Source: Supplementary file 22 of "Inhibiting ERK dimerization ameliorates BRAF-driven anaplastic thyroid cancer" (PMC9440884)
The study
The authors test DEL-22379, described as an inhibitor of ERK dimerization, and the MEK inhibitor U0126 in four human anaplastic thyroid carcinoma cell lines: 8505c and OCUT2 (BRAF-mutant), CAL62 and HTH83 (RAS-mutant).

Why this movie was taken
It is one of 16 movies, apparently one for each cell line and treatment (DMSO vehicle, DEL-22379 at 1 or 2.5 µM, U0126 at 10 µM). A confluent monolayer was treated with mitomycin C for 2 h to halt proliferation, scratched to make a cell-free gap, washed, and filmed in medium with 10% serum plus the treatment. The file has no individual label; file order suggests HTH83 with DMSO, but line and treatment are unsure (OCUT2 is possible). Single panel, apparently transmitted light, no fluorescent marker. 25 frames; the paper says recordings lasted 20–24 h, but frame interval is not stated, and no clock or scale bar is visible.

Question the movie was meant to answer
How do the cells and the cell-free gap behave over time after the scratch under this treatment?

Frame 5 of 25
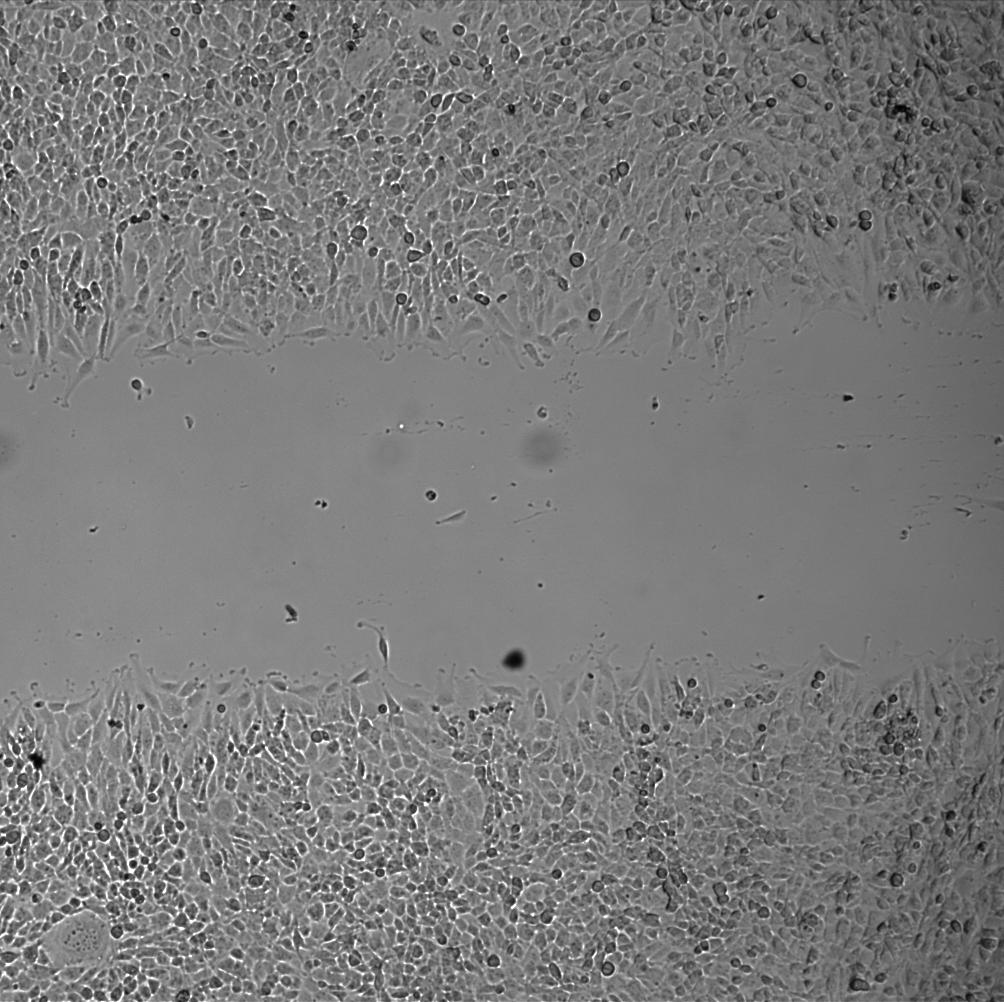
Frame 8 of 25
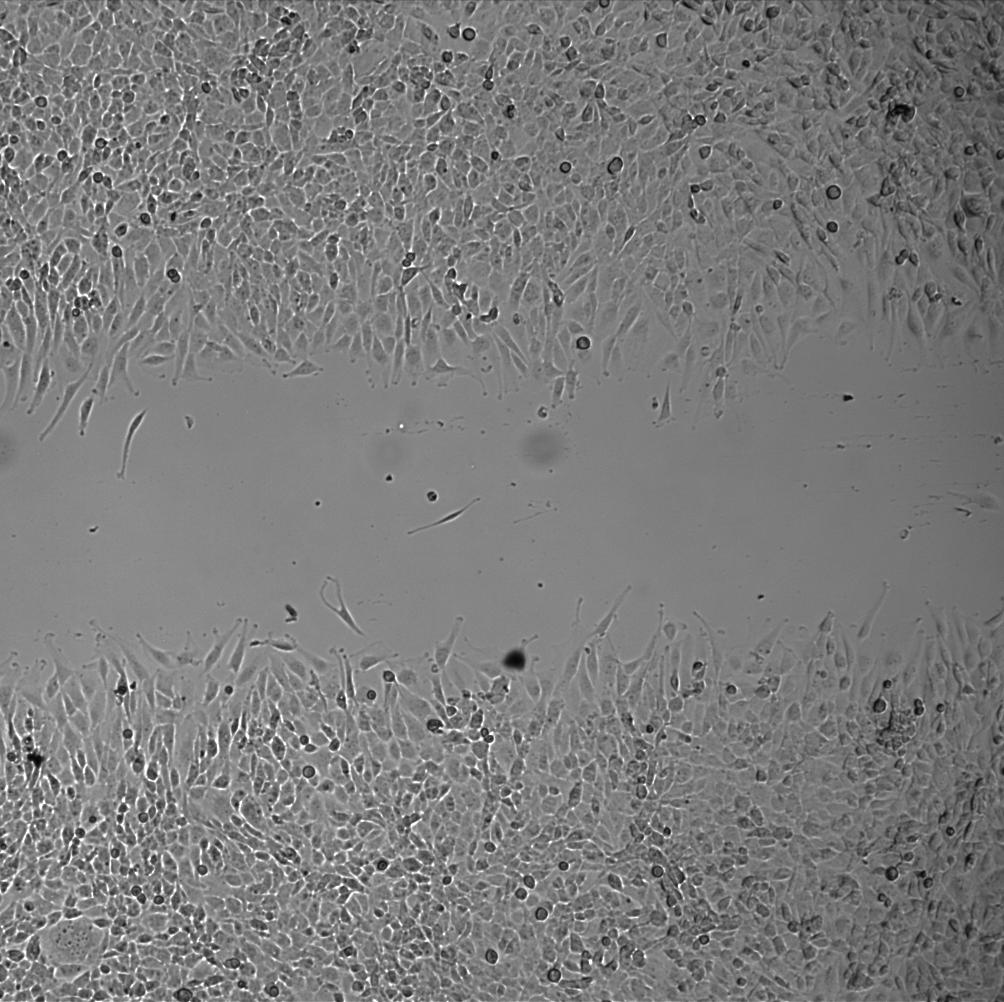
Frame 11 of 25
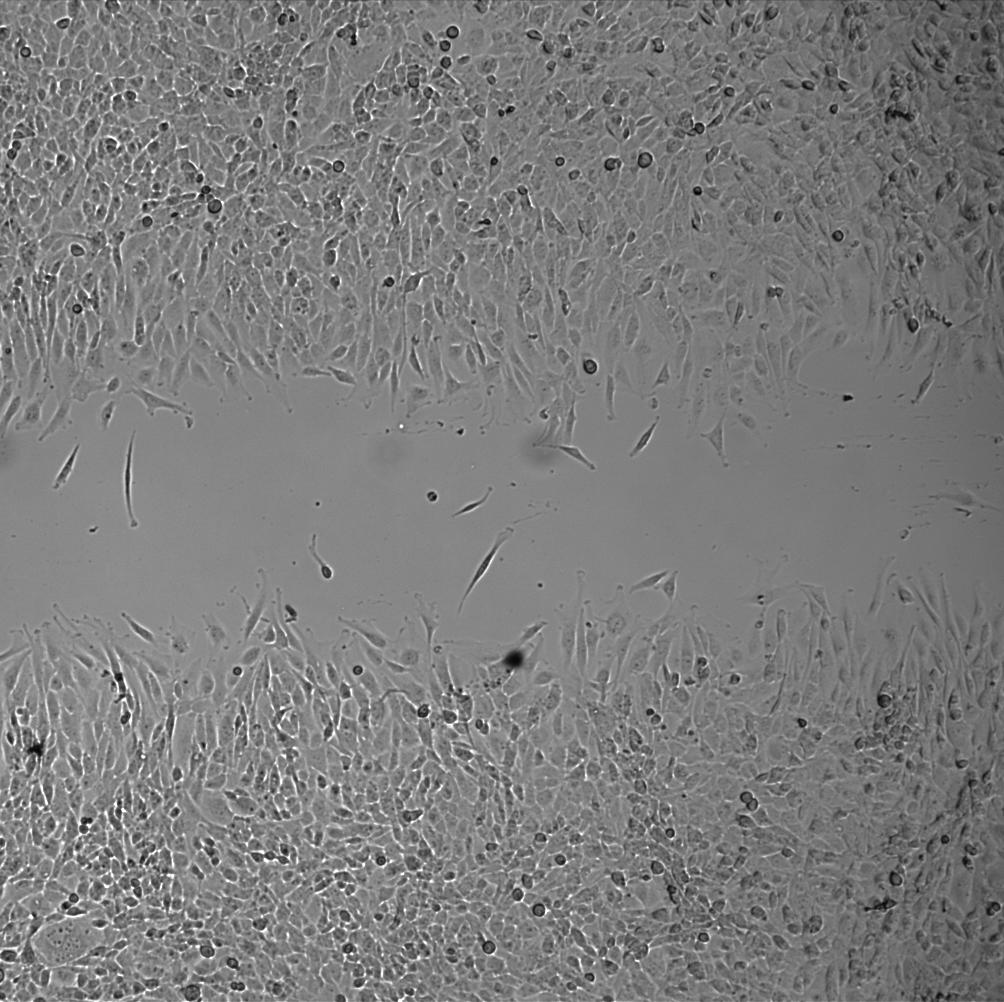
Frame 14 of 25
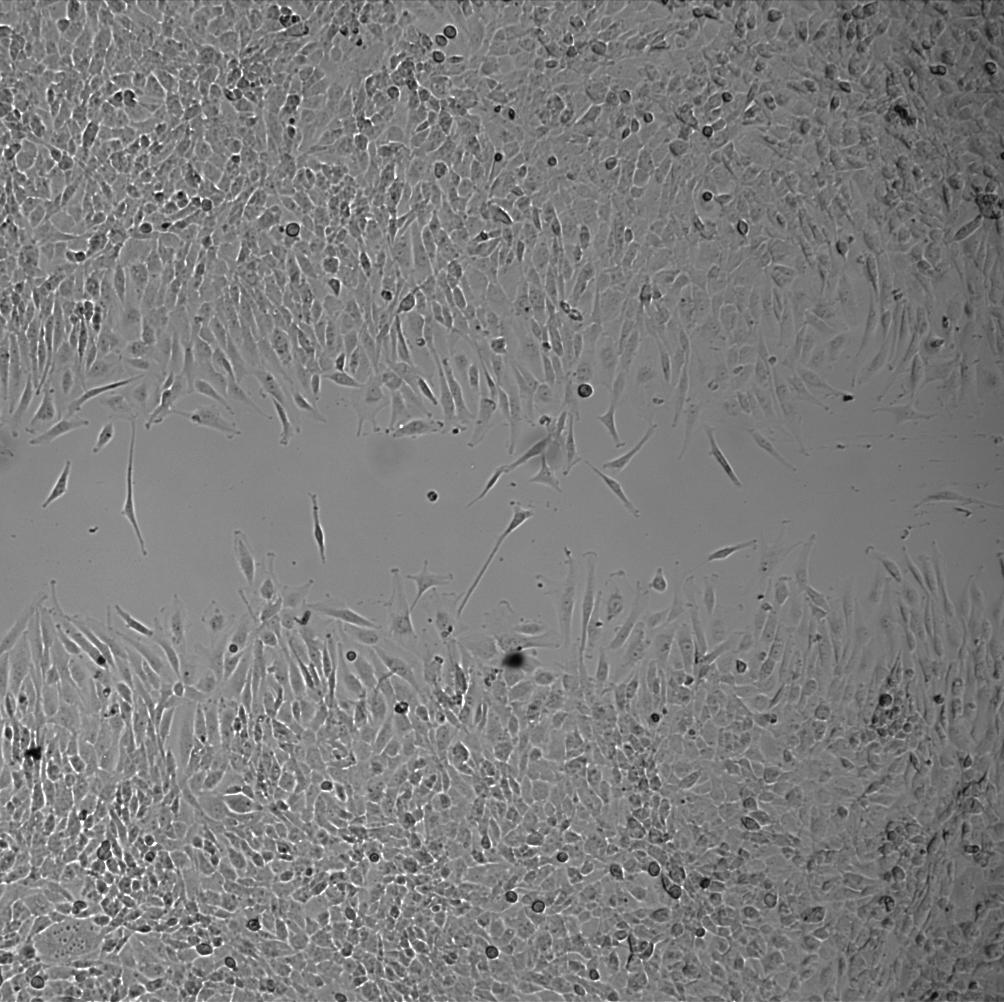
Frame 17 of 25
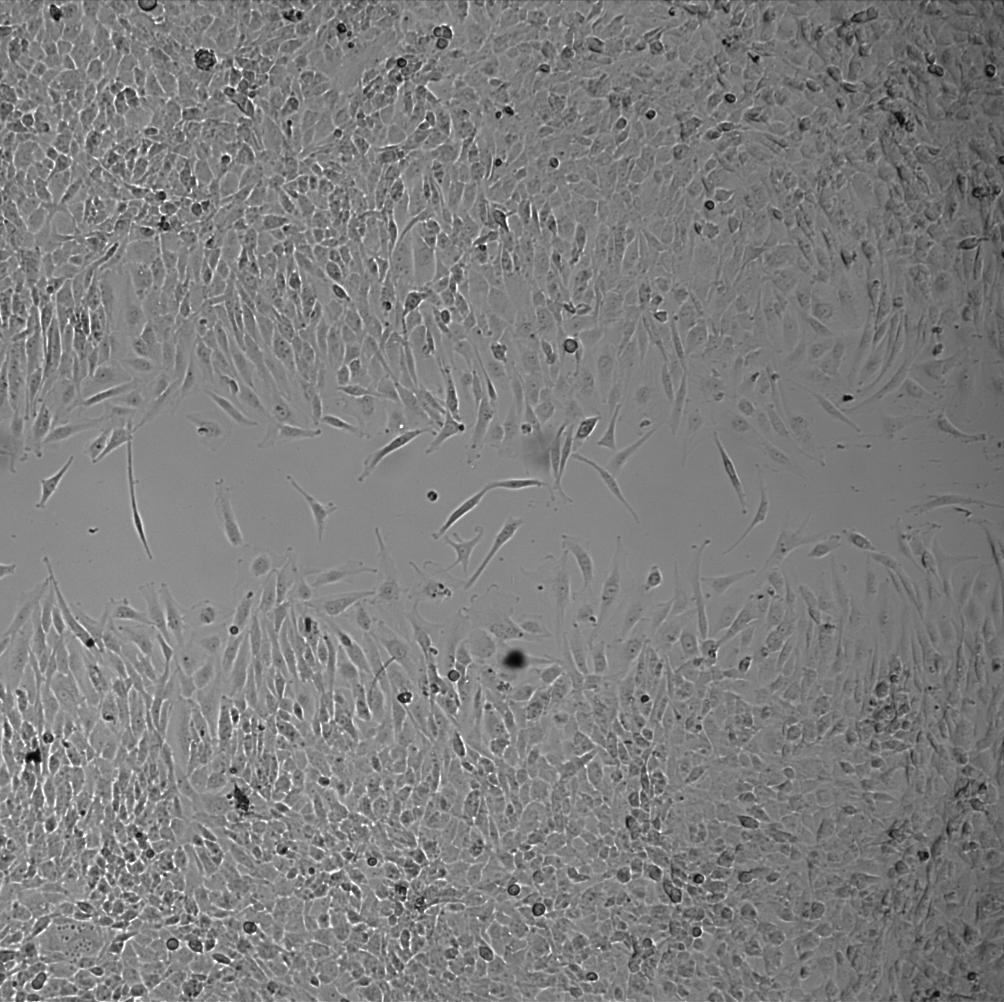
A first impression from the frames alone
A cell stays round for about eleven frames while riding with the front, then spreads and crawls on undivided. Seen: a smooth round cell is carried toward the gap at roughly the pace of the upper edge, flattens at about frame 15 and then moves as one angular, granular cell. Established: ordinary mitotic rounding is much shorter, and slippage from prolonged arrest without division is known. Inference: if frames are about hourly, it was round for many hours. It could be a loosely attached cell carried on its neighbours until it found a foothold, or an arrested mitotic cell that slipped. Another small round body in the lower sheet stays round from about frame 13 to 25 and never spreads, so recovery is not the general fate of persistent round cells.

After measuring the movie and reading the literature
Round wound-edge cell later spreads without dividing
One cell near a scratch wound stays round for about eleven frames while advancing faster than its neighbours, then flattens and crawls with no visible division; the likeliest reading is late re-attachment, but the cause was not tested.

What could not be tested comes first: there is no chromatin, membrane or adhesion marker, no z-stack and no stated interval. Cause is therefore inferred.

The event itself is seen in one cell. A dark round body of steady size is present in every frame from 4 to 14; at 15 it becomes angular and by 17 a spindle, with no second daughter visible. I re-checked the weak point, frames 14 to 15. No other moving round body was detected within 110 px and the step was ordinary, so the same cell very probably changed shape.

Two of the first reader's details change. The cell appears to come from a two-lobed dark object on the scratch margin in frame 1, though that first link rests on position alone. And it did more than ride: it advanced 91 px while nearby texture moved 45 px. A stricter test on the closest neighbours gave 57.5 px, which weakens the contrast but does not remove it. Leaders at the front went further still.

How common is it? Among 33 moving round-body tracks that ended by frame 22 in three movies, round-then-spread was clear in 3, including this cell, and probable in 1. A fourth clear case, in MOESM23, was found outside that census. Most other tracks stayed dark, faded, vanished or were unreadable. This is an occasional outcome, and only this cell and the MOESM23 cell were traced to the scratch margin. Another clear case arose inside the sheet.

I favour a loosely attached, viable cell that re-attached where the sheet was sparse (about 0.6). That the scratch loosened it is less secure (about 0.4). Mitotic slippage remains open (about 0.15), as does uptake of a dense fragment (about 0.12): two bodies overlap early, and after spreading there is a ring-like inclusion that later looks dense. It may be no more than a nucleus, vacuole or overlying debris. The cell also slows after frame 18, so lasting recovery is not shown.

The source paper, in the passages read and in Fig. 3, reports wound area and not single cells. PMC8124513 already describes viable round cells that suddenly attach in time-lapse. What remains is a long example at a moving wound edge: a modest new case of a known behaviour. Imaging every few minutes in z with chromatin and membrane labels would separate the rivals.

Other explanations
Mitotic slippage, about 0.15. For: smooth, round, constant size, re-spreads as one. Against: apparent two-lobed start at the margin. The decisive test (chromatin, cyclin B) cannot be run here.

Cell-in-cell or uptake of a dense fragment, about 0.12. For: unequal bodies overlap in frames 2-3 and one is seen at 4; an inclusion is visible after spreading. Against: it could be the nucleus, a vacuole or debris on top. May coexist with re-attachment.

Exchange of cells between frames 14 and 15, about 0.08. Against: no other candidate moving round body within 110 px and an ordinary step length.

Injured cell recovering or dying slowly after brief spreading, about 0.05. For: slowing after frame 18 and the dense body at 23-25.

Imaging artefact, below 0.01.

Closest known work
Nearest: PMC8124513 (opened). Viable rounded floating cells of adherent cancer lines re-attach; time-lapse showed 'sudden spontaneous attachment of floating cells'. Same: late settling of a round viable cell. Differs: other lines, cells shed mainly around division, no scratch or moving sheet. What is left as new is only the setting and one long example.

PMC3006339 (opened): slippage or death in drug-induced mitotic arrest, with a cyclin B reporter.
PMC5505699 (opened): mitosis-driven entosis in adherent epithelial cells; bears on the inclusion.
PMC12524069 (opened): MEK inhibitors and entosis; bears on the inclusion only.
PMC3167843 (abstract only): cell damage versus free space in wound assays.

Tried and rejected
Optical flow gave 41 of the cell's 90 px and was dropped. A strict template missed many visible round bodies; a loose one also caught nuclei and debris, so its track lengths are not used. The intermediate census missed the MOESM23 re-spreader, so 3 of 33 is not a true rate; fates were scored by eye, by one unblinded observer. Tracks still round at the end, or that did not move, were left out, and these would lower the share that spread. The apparent event at (698,714), round in frames 2-11, dissolves into overlapping cells and is not counted. In MOESM25 (794,731) is round in frames 3-19 and then lost: fate unknown. The first reader's lower-sheet body is perhaps (650,711), which stays compact to frame 25; the match is uncertain. Line and treatment are unassigned, so no drug comparison was made.

